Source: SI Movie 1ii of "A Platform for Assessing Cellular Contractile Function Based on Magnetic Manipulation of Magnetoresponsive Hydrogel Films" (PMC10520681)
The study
The authors culture neonatal rat ventricular heart muscle cells on thin gelatin films containing iron oxide nanoparticles, clamp one half of each film to make a cantilever, load it with magnets, stimulate it electrically, and measure its deflection.

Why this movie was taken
It records the cell-covered film with electrical stimulation and, if it is Movie 1ii, no applied magnetic preload. Right: side view of the cantilever in buffer, ordinary camera, no fluorescence; the cells are on the top side. Left: oscilloscope screen, presumably the stimulation signal (5.00 V and 80.0 ms settings printed). The text gives 12 V pulses at 0.5 Hz, at room temperature. Recorded at 240 frames per second; the printed clock runs from 102981.28 to 102985.83 s, about 4.55 s. No scale bar; the free film is nominally 10 mm long and 0.2 mm thick.

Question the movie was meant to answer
Does the film's shape or position change over time, and how does any change relate to the oscilloscope signal?

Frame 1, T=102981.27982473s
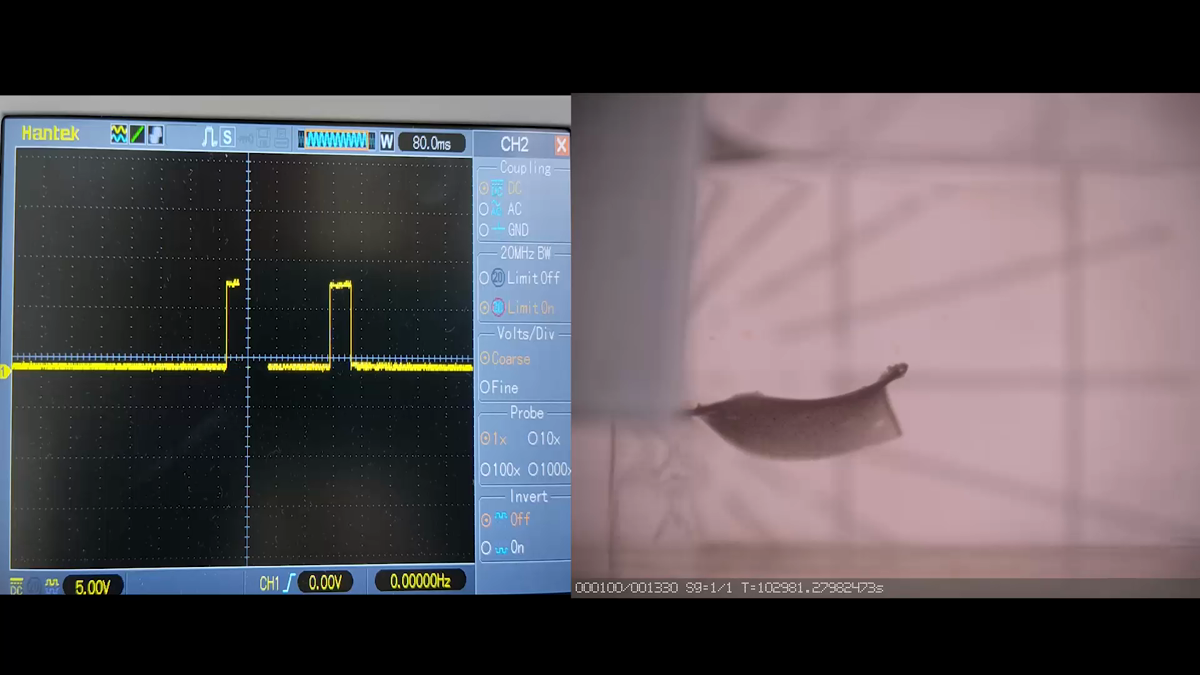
The system is a thin muscle built on a spring. Neonatal rat ventricular cardiomyocytes, too small to resolve here, lie on the upper face of a gelatin film darkened by iron oxide nanoparticles and clamped at one end. In such cells, a field pulse depolarizes the membrane, calcium enters through L-type channels (with some sarcoplasmic reticulum release, still immature in neonates), and myosin shortens the sarcomeres. If the cells adhere and beat together, this shortens the top face, so the film should bend upward; calcium removal and gelatin elasticity should then return it. Room temperature should slow both phases. The experiment asks whether the film moves and whether that motion follows the pulses.

The film is already concave on its cell side, with its free end raised and the outermost tip curled up. This fits standing tension in the cell layer, but uneven gelatin swelling, mounting or an ongoing twitch could look the same. The broad grey face is probably the film seen obliquely, so its depth is not its thickness. The newest part of the oscilloscope trace, just before the gap, is high: a pulse has apparently just begun, provided the panels are synchronized. One frame cannot show whether the cells have responded.

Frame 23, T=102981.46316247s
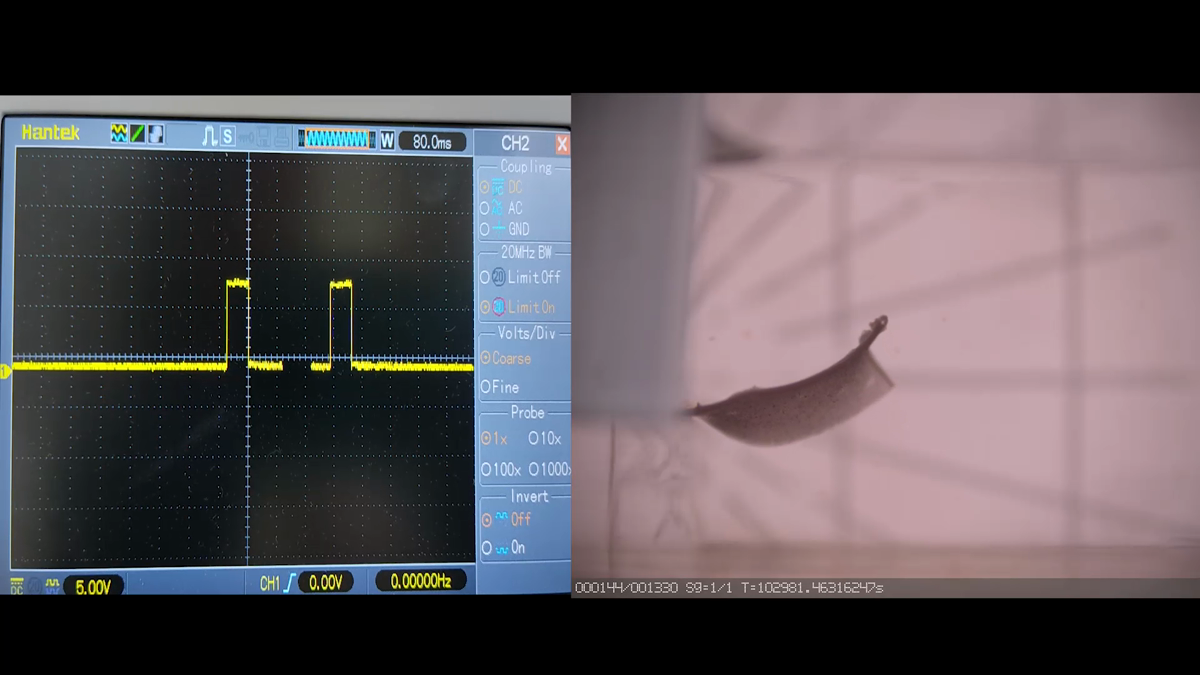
The heart muscle cells are now shortening together, bending the film toward their own face. Over 0.18 s the free end climbs steadily and draws back toward the clamp while the root stays put, so the cantilever curls more tightly rather than drifting as a whole. It moves slowly at first, then speeds up to a fairly steady climb with no clear peak yet. That slow start suggests the opening posture was near the resting curve, or just at contraction onset, rather than mid-twitch.

The stimulus ends within the first 33 ms on the trace, yet most of the rise comes afterwards. If the panels are synchronized, the field is therefore triggering the bend rather than holding it up: probably calcium that entered during the action potential is still binding troponin and recruiting myosin cross-bridges. Room temperature, buffer drag and the compliant gelatin may all prolong the climb. A spontaneous beat coinciding with the pulse remains possible until the pairing repeats.

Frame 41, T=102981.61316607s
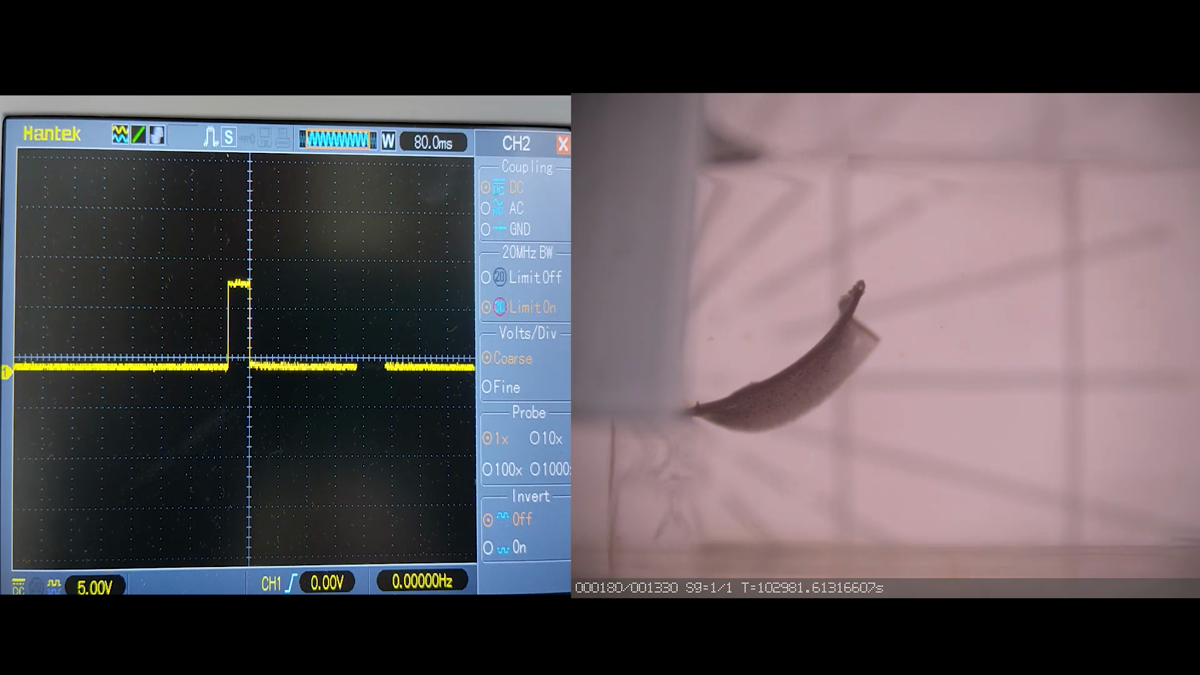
The heart muscle cells are still winning against the gelatin, but their contraction is losing pace. The film's free end keeps rising and drawing back toward the clamp over this 0.15 s, slowing to about two-fifths of its initial speed by the end. It has neither clearly stopped nor reversed, so the twitch has not clearly peaked. As curvature grows, the film's elastic recoil increases, while the cells are probably recruiting fewer new cross-bridges as cytosolic calcium levels off or starts to fall. Sarcomeres that have already shortened also generate less force. Deflection alone cannot separate these causes.

No new stimulus appears: the trace stays at baseline, and the second pulse that vanishes is an older sweep being overwritten. The rise therefore continues without the field, supporting a triggered contraction rather than direct electrical deflection. The film's oblique face also narrows. In the study's companion movie of a film moved by magnets, the face narrows in the same way whenever the film rises, so this probably reflects how a clamped film bends and is viewed rather than a twist produced by the cells.

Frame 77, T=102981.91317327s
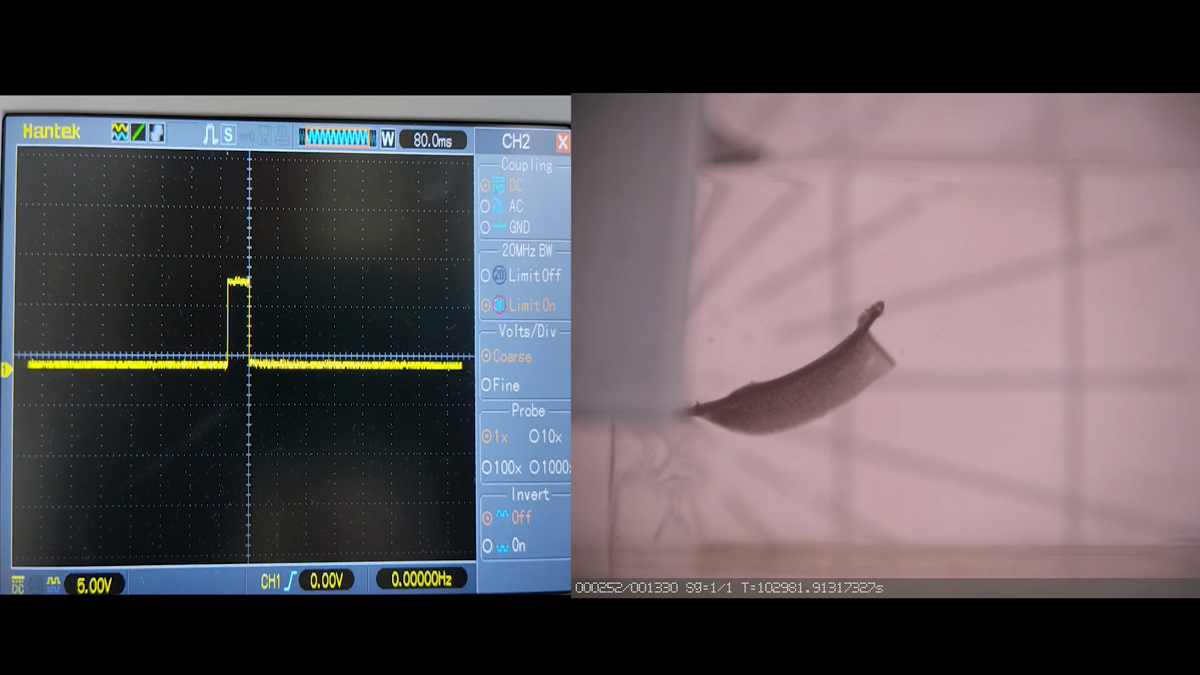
The heart muscle cells reach the peak of their twitch and begin to relax, letting the gelatin spring the film back. The free end rises slightly more, is nearly still between about 981.66 and 981.71 s, then drops and swings away from the clamp. The peak comes roughly 0.4 s after the apparent pulse onset, at zero stimulus, and the trace stays at baseline throughout, so no field change triggers the reversal.

The return starts slowly and is still speeding up at the end, with the film clearly flatter but not yet settled. This fits cross-bridge force fading gradually below the film's stored elastic recoil. Underneath, SERCA and the sodium-calcium exchanger are probably clearing calcium, so it leaves troponin; room temperature should slow this. The film's oblique face widens again as it falls, so the apparent tilt follows the bend in both directions, as expected if it depends on film position. Whether the film regains its opening curve remains to be seen.

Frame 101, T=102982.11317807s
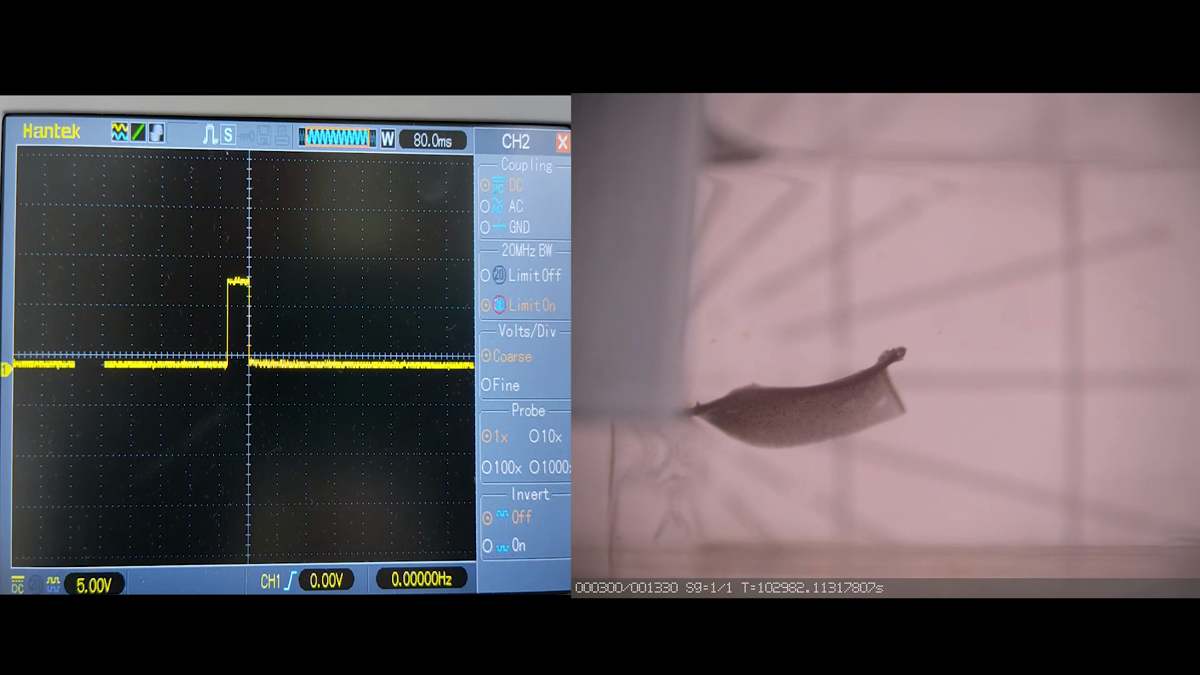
The heart muscle cells keep relaxing, and the gelatin unbends steadily as their pull fades. The free end drops and swings away from the clamp at a nearly constant rate over this 0.2 s, so the earlier acceleration has levelled off without clear slowing. The film is flatter but still concave on its cell side, and its curled tip persists. Its oblique face widens slightly more, as expected if the twist is still unwinding.

If the cells had let go abruptly, a damped elastic film should fall fastest early, then slow as its stored bend ran out. The even descent suggests instead that the gradual loss of cross-bridge force sets the pace, probably through calcium removal and cross-bridge detachment slowed by the cold, though buffer drag may contribute.

About 0.4 s past the peak, relaxation has already lasted about as long as the rise. The newly written trace stays at baseline; the displayed pulse is from the earlier sweep, so no new stimulus has arrived.

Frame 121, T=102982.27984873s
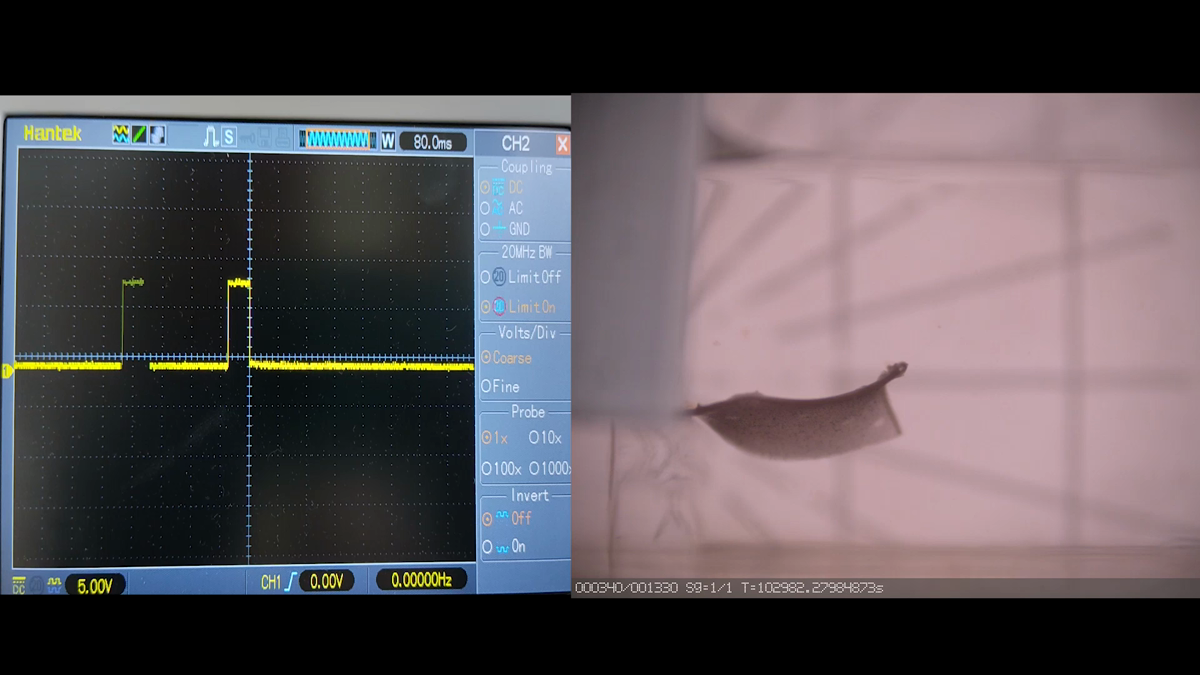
The heart muscle cells finish their relaxation and begin a new twitch as a new stimulus reaches them. The film's free end keeps falling for about the first 70 ms, brakes, and reaches its low point near 982.22 s. By 982.28 s its tip has already turned slightly upward and toward the clamp, while the midsection is still sinking. As the tip brakes and turns, the part nearest the clamp drops several times faster than before. That fits an early cell pull that first lifts the free end and, against buffer drag, pushes the near-clamp part down; distal cells firing first is another possibility. The remaining concavity may be built-in shape, resting tension or both.

A fresh pulse is first displayed at 982.28 s, with about 60 ms of it already written, so it began near 982.22 s, about 1 s after the first. That is nearer 1 Hz than the stated 0.5 Hz, and the scope sweeps at the rate its 80 ms setting implies, so a wrong clock is unlikely to explain it. The tip's turn and the pulse coincide within the trace's update step, so their order is unresolved if the panels are synchronized. The cells have probably repolarized enough to fire again; a full climb now would strengthen the pairing between stimulus and contraction.

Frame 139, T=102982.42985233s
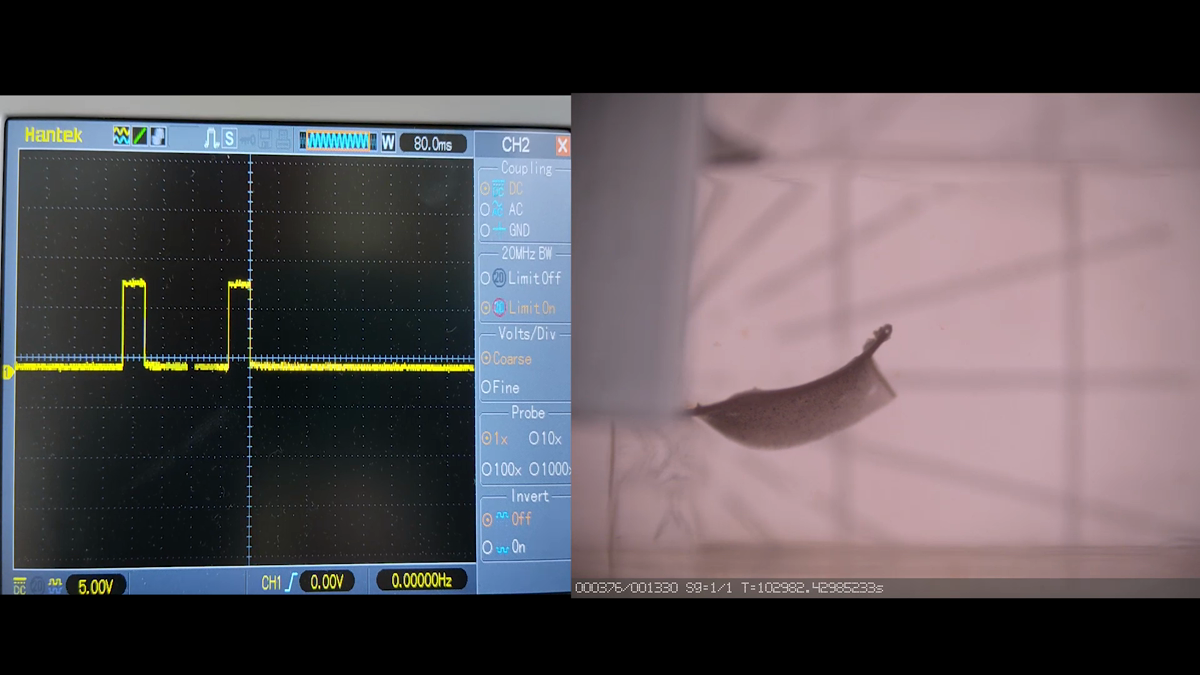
The heart muscle cells drive a second coordinated twitch, answering the question left by the new pulse. The tip is already climbing as the interval opens, and the turn spreads toward the clamp: the midsection starts to lift at once and the near-clamp part by about 982.32 s. The free end then climbs and draws back toward the clamp, slowly at first and then several times faster, with no sign of a peak. The root stays fixed and the oblique face narrows slightly, as before when the film rose.

The trace is back at baseline between about 982.33 and 982.35 s, yet most of the climb follows. Calcium released or admitted during the action potential is probably still recruiting cross-bridges, ahead of any substantial clearance.

Two rises about 1 s apart, each starting with a pulse, make pacing the likelier explanation; a spontaneous rhythm near the same rate is weakened, not excluded. The cells were evidently excitable again before the film had fully settled, so some residual tension may carry from beat to beat.

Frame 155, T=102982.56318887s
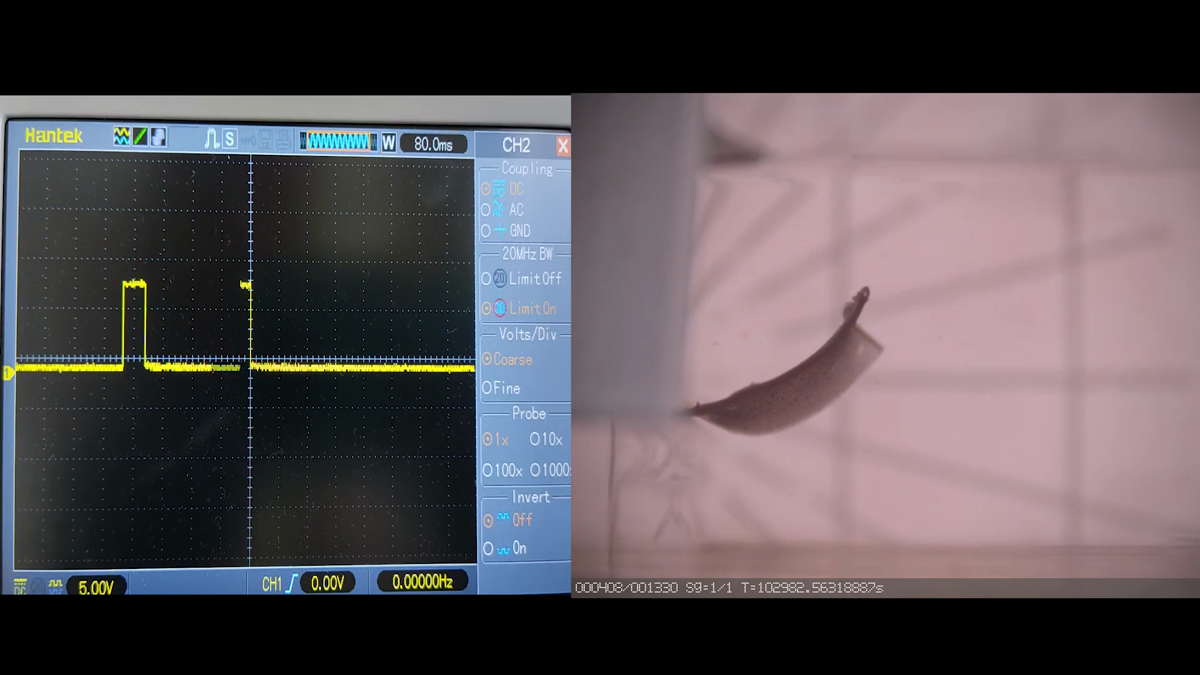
The heart muscle cells are still shortening and have entered the later, slowing part of the second twitch. Over 0.13 s the free end keeps climbing and draws back toward the clamp, but its upward speed falls by about two-fifths, with no stop or reversal. Part of that loss is geometric: a steeper film moves its tip more inward and less upward. Speed along its path still falls by about a third, which probably reflects growing elastic recoil while fewer new cross-bridges are recruited as calcium nears or passes its peak.

The midsection also lifts and the oblique face narrows, most clearly near the free end, as it did when the film rose before.

The trace stays at baseline; the disappearing pulse is an old sweep being overwritten. About 0.3 s after the apparent pulse onset, the cells are slowing at much the same stage as in the first beat, before its peak near 0.4 s. That strengthens the case for a repeatable, triggered twitch.

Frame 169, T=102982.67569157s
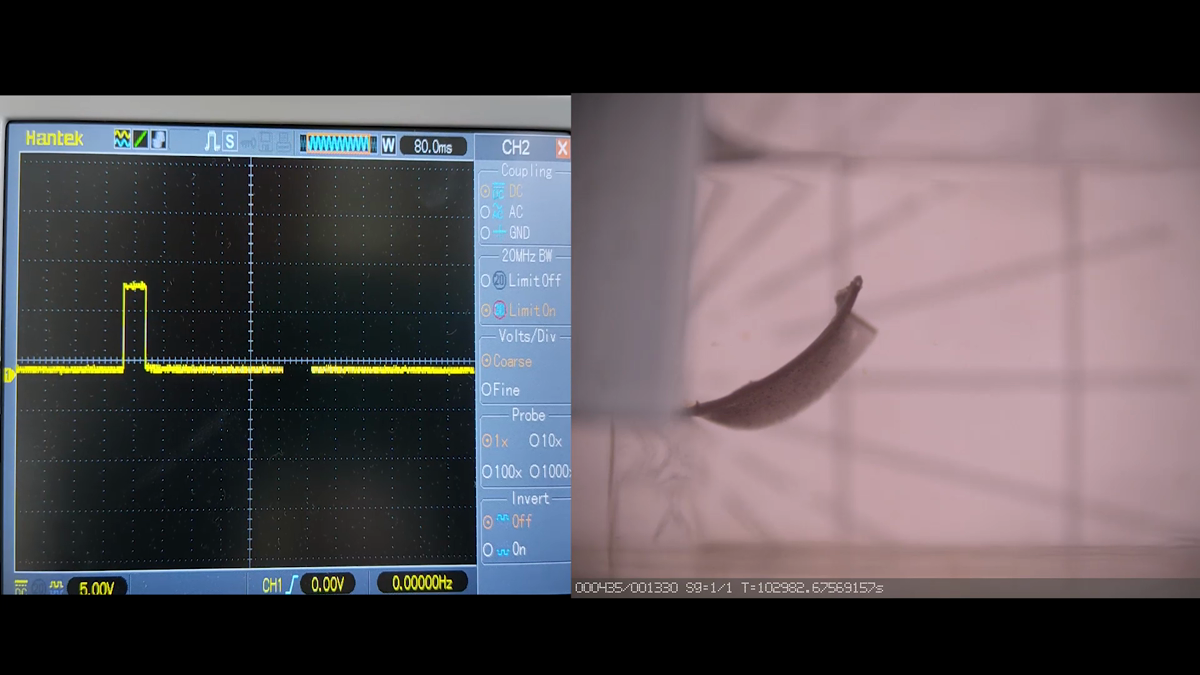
The heart muscle cells bring their second twitch close to its peak. About three-quarters of this interval's climb comes in the first 60 ms. The free end then only creeps upward, with no clear reversal, so relaxation has not visibly begun. Contractile force has probably almost come into balance with the gelatin's elastic recoil. Calcium uptake by SERCA and extrusion by the sodium-calcium exchanger may already have begun, but a near-standstill in deflection cannot show calcium falling.

The trace stays at baseline, so the cells hold this bend without the field. They reach it about 0.4 s after the apparent pulse onset, matching the first beat's peak time. That repeated delay fits a stereotyped excitation-contraction cycle and further strengthens the case for pacing. The film's lower edge lifts a little more than its tip and its oblique face narrows, so the face again follows the bend.

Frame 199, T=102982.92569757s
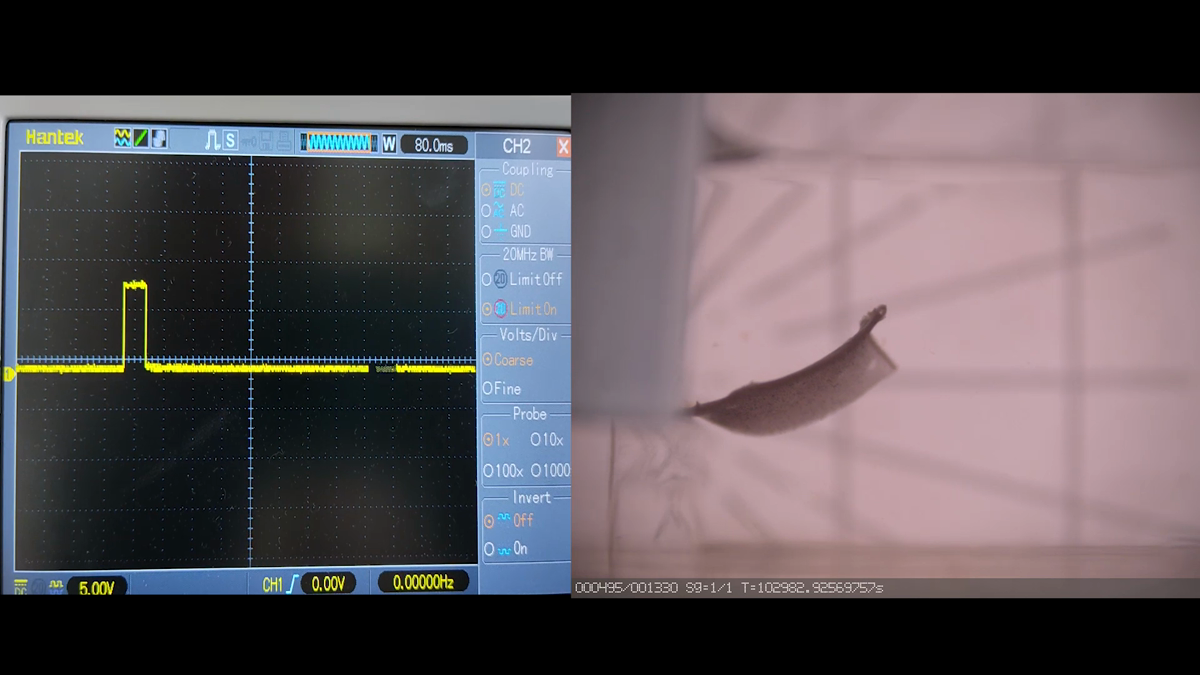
The heart muscle cells pass the peak of their second twitch and begin to relax, so the gelatin spring starts unbending the film. The free end barely moves for the first 40 ms or so, then drops and swings away from the clamp. It falls about twice as fast late in the interval as just after the turn, while the root stays fixed. A rounded peak and gathering descent fit a gradual loss of attached cross-bridges, probably as calcium is cleared and leaves troponin, rather than a sudden release.

The turn comes about 1 s after the first beat's peak and again near 0.4 s after pulse onset. The trace stays at baseline, so no visible stimulus change times the reversal. Two matching lags make an intrinsic, pulse-started twitch the best explanation. The lower edge of the free end falls further than the curled tip and the oblique face widens, so the apparent twist again unwinds with relaxation. The film is still falling, so its return to the earlier low point is untested.

